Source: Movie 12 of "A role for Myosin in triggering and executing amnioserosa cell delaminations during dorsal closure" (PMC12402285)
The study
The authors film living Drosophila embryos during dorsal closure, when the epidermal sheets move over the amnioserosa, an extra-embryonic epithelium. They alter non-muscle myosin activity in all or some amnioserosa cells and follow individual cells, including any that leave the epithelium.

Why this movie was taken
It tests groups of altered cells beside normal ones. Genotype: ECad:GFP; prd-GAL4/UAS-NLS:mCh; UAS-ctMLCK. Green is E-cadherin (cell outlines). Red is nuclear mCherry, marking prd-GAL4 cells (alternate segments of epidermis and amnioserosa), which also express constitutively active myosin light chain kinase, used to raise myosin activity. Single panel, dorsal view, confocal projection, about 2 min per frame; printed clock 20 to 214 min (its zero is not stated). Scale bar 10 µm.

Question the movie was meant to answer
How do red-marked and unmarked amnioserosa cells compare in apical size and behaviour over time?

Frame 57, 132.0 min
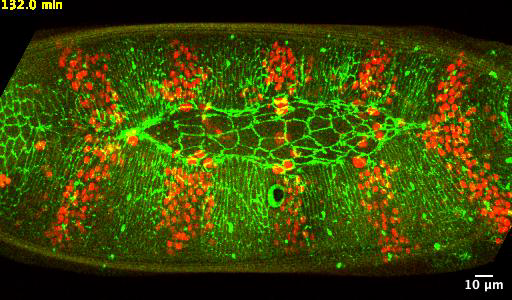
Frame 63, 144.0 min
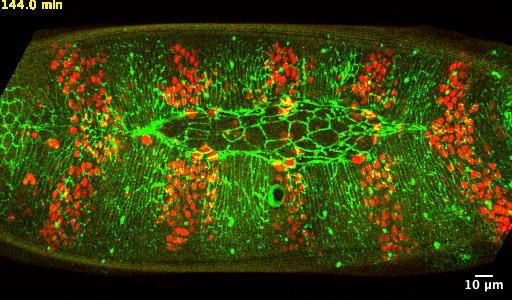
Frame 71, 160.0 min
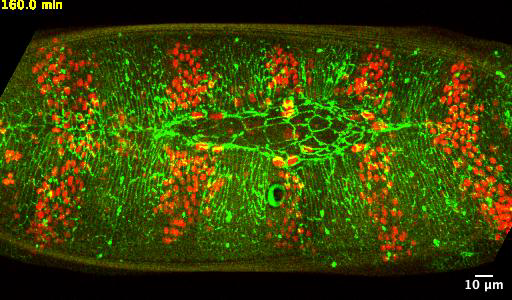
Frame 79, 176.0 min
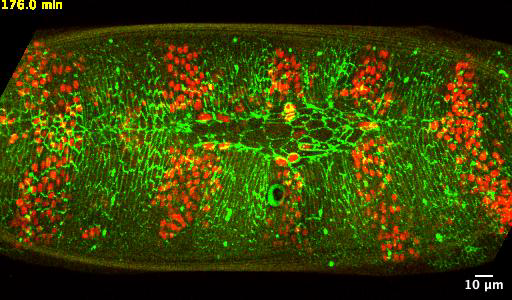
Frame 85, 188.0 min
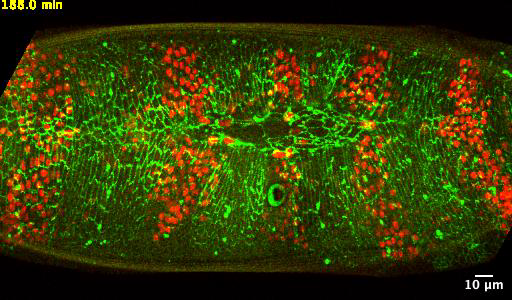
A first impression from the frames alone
Both zipping corners slow or pause where they meet a marked (ctMLCK) stripe. Seen: the anterior corner zips at about 0.7 µm/min through unmarked epidermis (132-160 min). It slows to roughly 0.4 µm/min once it reaches the first marked trunk stripe (160-188 min), then closes the slit past it. The posterior corner jumps about 10 µm by 138 min, then moves little until about 198 min, with marked nuclei sitting at or beside it for much of that pause. The notes treat these as separate speed changes. Inference: high-myosin stripes may act as segmental brakes on zipping, either because stiff margin cells seal slowly or because retained marked cells sit between the edges. Segment matching at compartment borders, or ordinary late slowing, could give the same pattern.

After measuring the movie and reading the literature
Closing seam slows at high-myosin stripes
In two fly embryos with stripes of raised myosin activity, both ends of the closing back seam moved more slowly inside the scored stripes (4 of 4 crossings, 3 clearly), while in one control embryo neither end slowed there; the cause is untested.

The decisive test, replicate embryos with ctMLCK limited to epidermis or to amnioserosa, cannot be run here, and the lower-myosin movie gives a partly similar slowing. Cause is therefore untested.

During dorsal closure the epidermal edges zip inward from two corners. I marked both corners on shuffled, green-only crops and compared them with stripe borders from the red channel.

In the main movie the posterior pause is real: 0.66 µm/min just before its stripe and 0.24 inside, until the movie ends. Measured against the moving stripe the fall remains, 0.52 to 0.17, so drift is not the cause. The corner was also slow, 0.21, at clock 98-118 before reaching this stripe. The anterior slowing, 0.57 to 0.37, is within the range that a 3-pixel reading error allows, followed by 0.71.

In Movie 19, ctMLCK plus RHG miRNA, the posterior corner falls from 0.77 to 0.28 and the anterior from 0.71 to 0.13. So 4 of 4 scored encounters in two ctMLCK-stripe embryos are slower, 3 of 4 beyond reading error. In one stripe control, 0 of 2 slow: 0.83 to 1.74 and 0.75 to 1.18, from three points each. Rab5DN does not slow the posterior corner in its stripe, and whole-amnioserosa ctMLCK gives a steady 0.63-0.76.

Several measurements count against a specific brake. MbsN300, which lowers myosin activity, slows from 0.46 to 0.31 to 0.17. Rab5DN slows after its stripe (0.41). Only 2 of 4 ctMLCK encounters speed up on leaving; Movie 19 anterior stays at 0.22 and main posterior never exits. The control's anterior corner is slow, 0.25, in the early phase near the first marked stripe, which I did not score as an encounter. Perturbed embryos may simply lack the normal late acceleration.

The tissue responsible is unknown. Marked large cells sit at the stalled posterior corner, but also at the control's corner as it passes.

The source paper uses these embryos to count delaminations; the text passages, Figs 4 and 6 and the supplement text do not report corner speed. The nearest opened paper shows that Hox identity of the margin sets posterior zipping (PMC5344535); ctMLCK is known to slow amnioserosa contraction (PMC3997421). What remains possibly new is slower corner advance inside ctMLCK stripes, seen in two embryos.

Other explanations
(1) General slow or late closure coinciding with the stripe, about 25%. For: MbsN300 posterior 0.46, 0.31, 0.17 before, in, after; Rab5DN 0.41 after its stripe; two ctMLCK encounters without recovery. The control's late acceleration may simply be missing in slow embryos. Against: main anterior and Movie 19 posterior speed up after the stripe.
(2) Normal segmental or Hox differences and segment matching, exposed in slow embryos, about 17%. For: PMC5344535; early slowness near the first marked stripe in the control. Against: control does not slow at the two scored stripes.
(3) Crowded unmarked amnioserosa ahead of the posterior corner, about 8%. For: region stays wide, then flattens. Against: does not explain the front.
(4) Artefact of drift or corner reading, about 5% for the posterior pause, higher for the main anterior slowing.

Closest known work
Nearest opened: PMC5344535 (by keyword): loss of abd-A or Abd-B delays posterior closure through faulty zipping. Same: zipping depends on local margin identity. Differs: Hox mutants, no myosin activation and no corner speed across marked stripes in the passages read.
PMC3997421 (opened by keyword): ctMLCK throughout the amnioserosa slows its cells' contraction from 40 min on. Same: more myosin activation can slow movement. Differs: whole tissue, cell contraction.
PMC7665897 (abstract only): steppke sealing defects, distinct from myosin mis-regulation.
PMC12402285: source, same movies, different question.
Left as possibly new: slower corner advance inside ctMLCK stripes. Older work on stripes of Rho or myosin transgenes is recalled only and was not found by the searches.

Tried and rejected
Automatic segmentation leaked into epidermis and was dropped. An unblinded first look suggested no anterior slowing; shuffled scoring suggested modest slowing, and the noise test shows the two ranges overlap. MbsN300 as a second high-myosin case rejected: it is a constitutively active phosphatase subunit and the paper treats its cells as less contractile. Drift rejected. MbsN300 and Rab5DN anterior passages had too few in-stripe points. Passages of the first and last marked stripes were not scored in all movies. Claim of clear recovery after the stripe narrowed to 2 of 4.

